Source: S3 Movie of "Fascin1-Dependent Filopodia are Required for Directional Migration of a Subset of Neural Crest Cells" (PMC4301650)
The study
The authors make zebrafish mutants lacking fascin1a, an actin-bundling protein linked to filopodia (thin finger-like cell protrusions), and ask what it does in neural crest cells, which leave the neural tube and migrate through the embryo to form facial cartilage, peripheral neurons and other tissues.

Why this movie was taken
It is the wild-type reference for a companion movie of embryos lacking both maternal and zygotic fascin1a. A live Tg(sox10:rfpmb) embryo carries a membrane-bound red fluorescent protein in sox10-expressing neural crest cells, shown here in greyscale (bright = labelled membrane). Single panel, lateral view of cranial neural crest streams 1 and 2, from about 16 to 31 hours post fertilization. Confocal z-stacks, 10X objective, embryo mounted in agarose; 45 frames. The methods give one stack every 25 min for 18 h, which does not exactly match the caption's 15 h span, so the frame interval is uncertain. No printed clock or scale bar.

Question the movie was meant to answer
How do labelled cells in the first two cranial streams move, individually and as groups, and what protrusions do they make, in a normal embryo?

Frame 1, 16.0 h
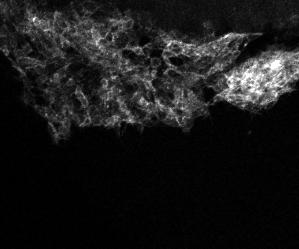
Cranial neural crest cells arise along the dorsal neural tube, undergo an epithelial-to-mesenchymal transition and crawl ventrally in separate streams. Stream 1 is known to supply the jaw and anterior skull, and stream 2 the hyoid arch. Actin-driven lamellipodia and filopodia pull and probe, while contact repulsion, mutual attraction and guidance cues keep the cells moving together. Fascin bundles actin into stiff filopodial cores, so this wild-type embryo shows how intact cells advance before fascin1a is removed.

Migration is already under way. The membrane reporter outlines a broad, loose mesh of cells, probably stream 1, with unlabelled gaps between them, as expected of mesenchyme touching only at intervals. Its ventral front is uneven: a pointed group leads at one end, and short processes reach into unlabelled territory elsewhere. At 10X, these could be single protrusions or whole cell tips, and the finest filopodia may go undetected.

The compact, brighter group beside it is probably stream 2, assuming anterior is to the left, though sox10-positive otic tissue could contribute. Its brightness may reflect dense packing, overlapping membranes or stronger reporter expression. A narrow unlabelled gap partly separates the groups, with a thin link of labelled cells or processes at its ventral end. One frame cannot show direction or speed.

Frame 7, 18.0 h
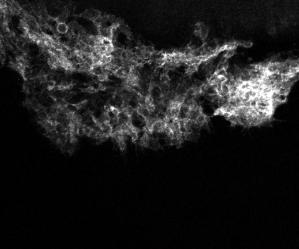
Both streams are advancing ventrally as cohesive groups. The front of stream 1 and the lower margin of stream 2 have moved into unlabelled territory, and stream 1's dorsal arm has shifted the same way by roughly half as much. The faint edge of the neural tube beside them stays in place, so whole-embryo drift does not explain the descent; local tissue growth could still add to it. Stream 1's front moves further than its dorsal arm, consistent with active crawling that spreads the stream.

The leading cells renew their protrusions as they go: tapered spikes along stream 1's front appear and are replaced between time points, and fine processes now project from stream 2's ventral and posterior margins. Actin polymerization and bundling probably drive this probing.

Behind the front, stream 1 loosens in its middle while dorsal cells gather into a denser cluster, perhaps as crest sorts around the eye. Labelled cells increasingly occupy the dorsal part of the inter-stream gap, but a persistent ventral opening, bridged intermittently by thin processes, shows the streams touching without broadly mixing.

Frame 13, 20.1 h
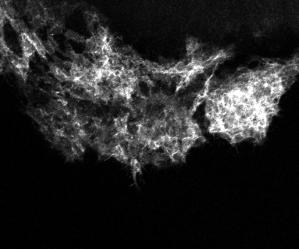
The two streams are separating more cleanly. The labelled cells between them thin from a broad band pressed against stream 2 to a narrow strand leading into stream 1's posterior edge, probably as cells join stream 1. The ventral bridge still touches at 19.4 h but has parted by 19.8 h. This reverses the earlier filling of the dorsal gap. Eph/ephrin repulsion appears to exclude crest from neighbouring tissues in mice and frogs [PMC2405773] and may act here, though tissue growth could also widen the cleft.

Stream 2 stays densely packed as its margin descends. Stream 1's front advances nearly as fast as before or slightly faster, and its dorsal arm follows; the neural tube's edge still stays put, so this is movement of the crest and perhaps of tissue growing with it, not whole-embryo drift. From about 19.1 h, fine processes concentrate at one part of stream 1's front; by 20.1 h a slender, branching projection reaches well ahead, probably a leader cell extending actin-rich protrusions.

A bright, round cell in the dorsal arm at 19.8 h is no longer evident at 20.1 h. Mitotic rounding is plausible, but no daughters are resolved.

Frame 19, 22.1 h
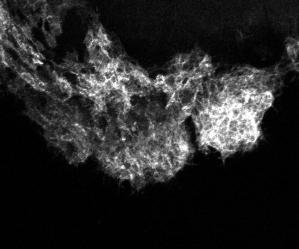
Stream 1's main ventral lobe catches up with its leader. The slender projection is gone by 20.4 h, replaced by bright, rounded cells at the margin that are absorbed into the front by about 21 h. Retraction or mitotic rounding could explain them, but no daughters are resolved. The lobe then becomes a dense, curved front bearing short, changing spikes, reaching by 22.1 h about where the projection had probed. The neighbouring anterior lobe barely descends, so whole-embryo drift alone cannot explain this advance; crawling and crowding from behind probably contribute.

Stream 2 descends and shifts toward stream 1 while staying compact, and its dorsal neck thins. A spike persists at its ventral margin from about 21.1 h, and the margin draws out to a point beneath it.

The clean separation I described was temporary dorsally: a cell rounded at 21.1 h appears to re-spread into a spindle, and fine labelled processes or cells refill the cleft. Ventrally, a narrow slit persists, so the boundary is holding locally, probably through repulsion or intervening unlabelled tissue.

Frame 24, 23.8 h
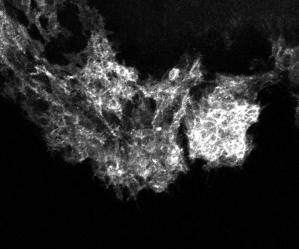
Stream 2 keeps descending at about its earlier pace as a packed block while its dorsal neck dims and thins, as if its trailing cells are being drawn into the arch. Its margin also moves toward stream 1, and labelled tissue behind it shifts the same way. Stream 1's anterior lobe does not share this shift, so regional growth is a better explanation than whole-embryo drift. The earlier ventral spike is gone by 22.8 h; other points replace it, and by 23.8 h a dimmer fringe lines the ventral and posterior margins, consistent with transient probing.

The dorsal refilling I noted is reversing: from 22.8 h an unlabelled pocket opens beside stream 2's neck, crossed by fine processes. The bordering cells stretch into dorsoventral strands feeding stream 1's ventral lobe, probably through polarized crawling, tension or both. The ventral slit persists.

Stream 1's front now creeps, at roughly half to two-thirds of its earlier rate, repeatedly renewing spikes at its tip, while its anterior lobe barely descends. A cell rounded at 23.5 h leaves only a small bright spot nearby at 23.8 h; death, division or movement out of focus are all possible.

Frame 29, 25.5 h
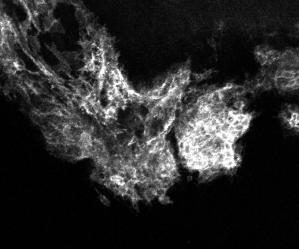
Both streams are still descending, slowly and together. Stream 2 advances at close to its earlier pace, and stream 1's front keeps the reduced pace it had already adopted, while stream 1's anterior lobe stays at the same level. Both streams also shift anteriorly with the tissue behind them. The anterior lobe does not share this shift either, so regional growth, rather than whole-embryo drift, probably contributes. One probable cell separates from the ventral lobe: it is rounded at the margin at 24.2 h, detached by 24.5 h, then elongates without clearly outrunning the front. Its neighbours keep replacing spikes.

The rounded cell in the dorsal strand at 23.8 h becomes two adjoining rounded profiles at 24.2 h, the best evidence yet for division; both are lost by 24.5 h, perhaps through re-spreading. Dorsal cells elsewhere form longer, aligned strands.

From 24.5 h, faint labelled cells or processes refill the dorsal pocket, while the ventral slit still separates the streams. Stream 2's posterior dorsal connection thins and fragments, consistent with trailing cells being drawn into its compact arch. Behind it, two new labelled groups come into view: a rounded structure with a striped wall, probably the otic vesicle, whose epithelium sox10 reporters also label [PMC2601039], and a separate cluster ventral to it, probably stream 3.

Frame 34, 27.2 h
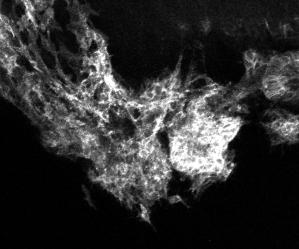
Stream 1's main mass is coming to rest while loosely attached cells at its margin remain mobile. At its posterior ventral corner, a cell protrudes, stands apart by 26.6 h, looks rounder at 26.9 h, then draws out into a spindle with a trailing or leading process. A bright cell still joined to the tip extends a long spike by 27.2 h, and the cell that separated earlier remains nearby as a thin profile. Such switching between rounded and elongated shapes suggests loosely attached leaders repolarizing.

Stream 2's dense core now descends at about half its earlier pace, but its ventral fringe lengthens into tapering processes, so its edge cells are still probing.

The streams become more closely linked at both ends of the slit. Ventrally, their margins meet from about 26 h, and by 26.9 h a firm labelled bridge closes the slit's mouth. Dorsally, a branched cell above the cleft extends processes, and by 26.9 h strands cross to stream 2. The slit is left as an enclosed pocket about two-thirds of its length at 24.9 h. Repulsion may therefore be local, or these links may lie at another depth. Stream 2's posterior dorsal connection also thickens again, weakening my reading that its trailing cells were being drawn in. The anterior shift of stream 2 and the tissue behind it continues, consistent with regional growth.

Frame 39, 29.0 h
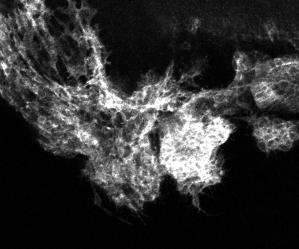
One of stream 1's loose leaders appears to cross over to stream 2. The cell at stream 1's posterior ventral corner elongates and moves posteriorly beneath stream 2 by 27.9 h, branches at 28.3 h, and meets stream 2's ventral fringe by 28.6 h, remaining drawn out from it at 29.0 h. It travels against the anterior shift of the tissue around it, so drift cannot explain this; it is probably crawling by repolarizing its actin protrusions. So the boundary does not confine every cell, although contact does not prove it has joined stream 2.

The bright tip cell fares differently: its spike thins and its body becomes indistinguishable from the front by about 28.6 h. The other solitary cell rounds, then extends long, fine processes beside the margin.

The main masses barely advance, and stream 1's ventral lobe even draws slightly back dorsally. Inside it, two adjoining rounded cells stand out at 28.6 h and are lost by 29.0 h, probably daughters of a recent division, although no rounded mother cell is resolved before them. The slit persists as an enclosed pocket, bridged both ventrally and dorsally, and stream 2's posterior connection becomes a smoother, arched band, perhaps from cells aligning under tension.

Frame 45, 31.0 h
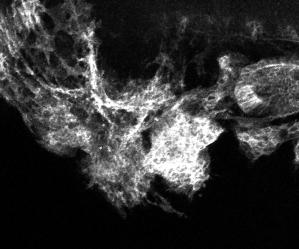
The leader that seemed to cross to stream 2 turns back, so its contact was transient. It hangs from stream 2's ventral fringe until 29.6 h, is free and branched by 30.0 h, stretches toward stream 1 at 30.3 h, and lies as a spindle beside stream 1's posterior corner by 31.0 h. It returns several times further than stream 2 shifts in the same time, so it probably crawls. Contact inhibition of locomotion, needed for crest migration in zebrafish [PMC5536867], could have repolarized it.

The other solitary cell nears stream 1's tip beside a process from the front at 29.6 h, and lies just beneath the tip at 30.0 h. A very long process then occupies this place at 30.3 h, reaching the edge of the field, and is shorter and blunt-ended at 30.7 h. It is probably that cell, stretched and reattached, as no separate cell remains. By 31.0 h only a stub is left.

Stream 2 and the tissue behind it, probably the otic vesicle, shift anteriorly while stream 1's anterior lobe does not. The streams therefore press together, probably through growth more than migration, yet the enclosed slit between them persists. Stream 2's fringe shortens into a compact margin.

Dorsally, a thin diagonal cleft opens from about 30.0 h but is partly refilled by 31.0 h, while stream 1's strands sharpen into a branched network, perhaps aligning under tension. A cell in its anterior part rounds at 30.3 h and is irregular by 30.7 h; mitosis is possible, but no daughters are resolved.

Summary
Cranial neural crest cells move ventrally as cohesive streams: edge cells extend and retract actin-based protrusions, while contacts and crowding behind the front probably keep each population together. Both streams descend from 16 h while the neural tube's faint edge stays put, at least to 20 h, so whole-embryo drift does not explain the early descent. Stream 1 remains a loose mesh and stream 2 a dense block. A projection leads stream 1 at 20.1 h, and the main lobe reaches its position by 22.1 h. Stream 1 slows from about 22 h and its main lobe comes to rest near 26 h; stream 2 keeps its pace until about 25.5 h, then slows. Rearrangement then dominates. Single cells stand apart from stream 1's margin, alternating between rounded and elongated shapes, and one reaches stream 2's fringe by 28.6 h, then turns back. Dorsal cells align into strands, forming a branched network by 31.0 h. A ventral slit separates the streams from about 20 h, is bridged at its mouth by about 27 h, and survives as a smaller enclosed pocket to 31.0 h, while the dorsal gap opens and refills repeatedly. Stream 2 and the probable otic vesicle shift anteriorly but stream 1's anterior lobe does not, so regional growth probably carries cells alongside their own migration.

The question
The movie answers this partly. Collective behaviour is clear: both streams advance ventrally without broadly mixing (16.0, 20.1, 23.8 and 25.5 h), then largely hold position (27.2 and 31.0 h). Individual behaviour is visible mainly at the margins, where cells detach, repolarize and sometimes reverse (24.5–31.0 h). Stream 1 makes short, changing spikes and a branched projection (20.1 h), and a very long process at its tip (30.3–30.7 h) is probably a separated cell that stretched and reattached. Stream 2 makes short points and a tapering fringe (27.2 h). Paired rounded cells at 24.2 and 28.6 h suggest that cells divide within stream 1. At 10X, filopodia cannot be reliably separated from thicker processes, interior cells cannot be tracked, and uncertain timing prevents reliable speeds. One wild-type embryo cannot show what fascin1a does.

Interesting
1. A stream 1 leader meets stream 2's fringe and returns (27.2–31.0 h), further than the surrounding tissue shifts. This could be contact repulsion or a failed exchange. The excursion is fairly certain, the mechanism is not. Photoconverting single leaders, with higher-resolution imaging and Eph/ephrin inhibition, would test it.

2. The slit survives as a pocket even after labelled cells bridge it dorsally and ventrally and the streams press together. It may hold unlabelled first-pouch endoderm, which lies directly beside hyoid crest at 24 h [PMC479042], acting as a local barrier, with repulsion optional. Persistence is well supported, its contents are a guess. An endodermal reporter, or embryos lacking the first pouch, would show whether the slit depends on this tissue.

3. Dorsal strands sharpen into a branched network as stream 1 slows and stops (23.8–31.0 h). Tension from neighbouring tissue shifting anteriorly, or guidance around unlabelled tissue such as the eye or trigeminal ganglion, could align the cells. Alignment is clear, though depth may exaggerate it, and tension is speculative. Laser-cutting strands and measuring recoil, alongside reporters for those tissues, would separate these ideas.

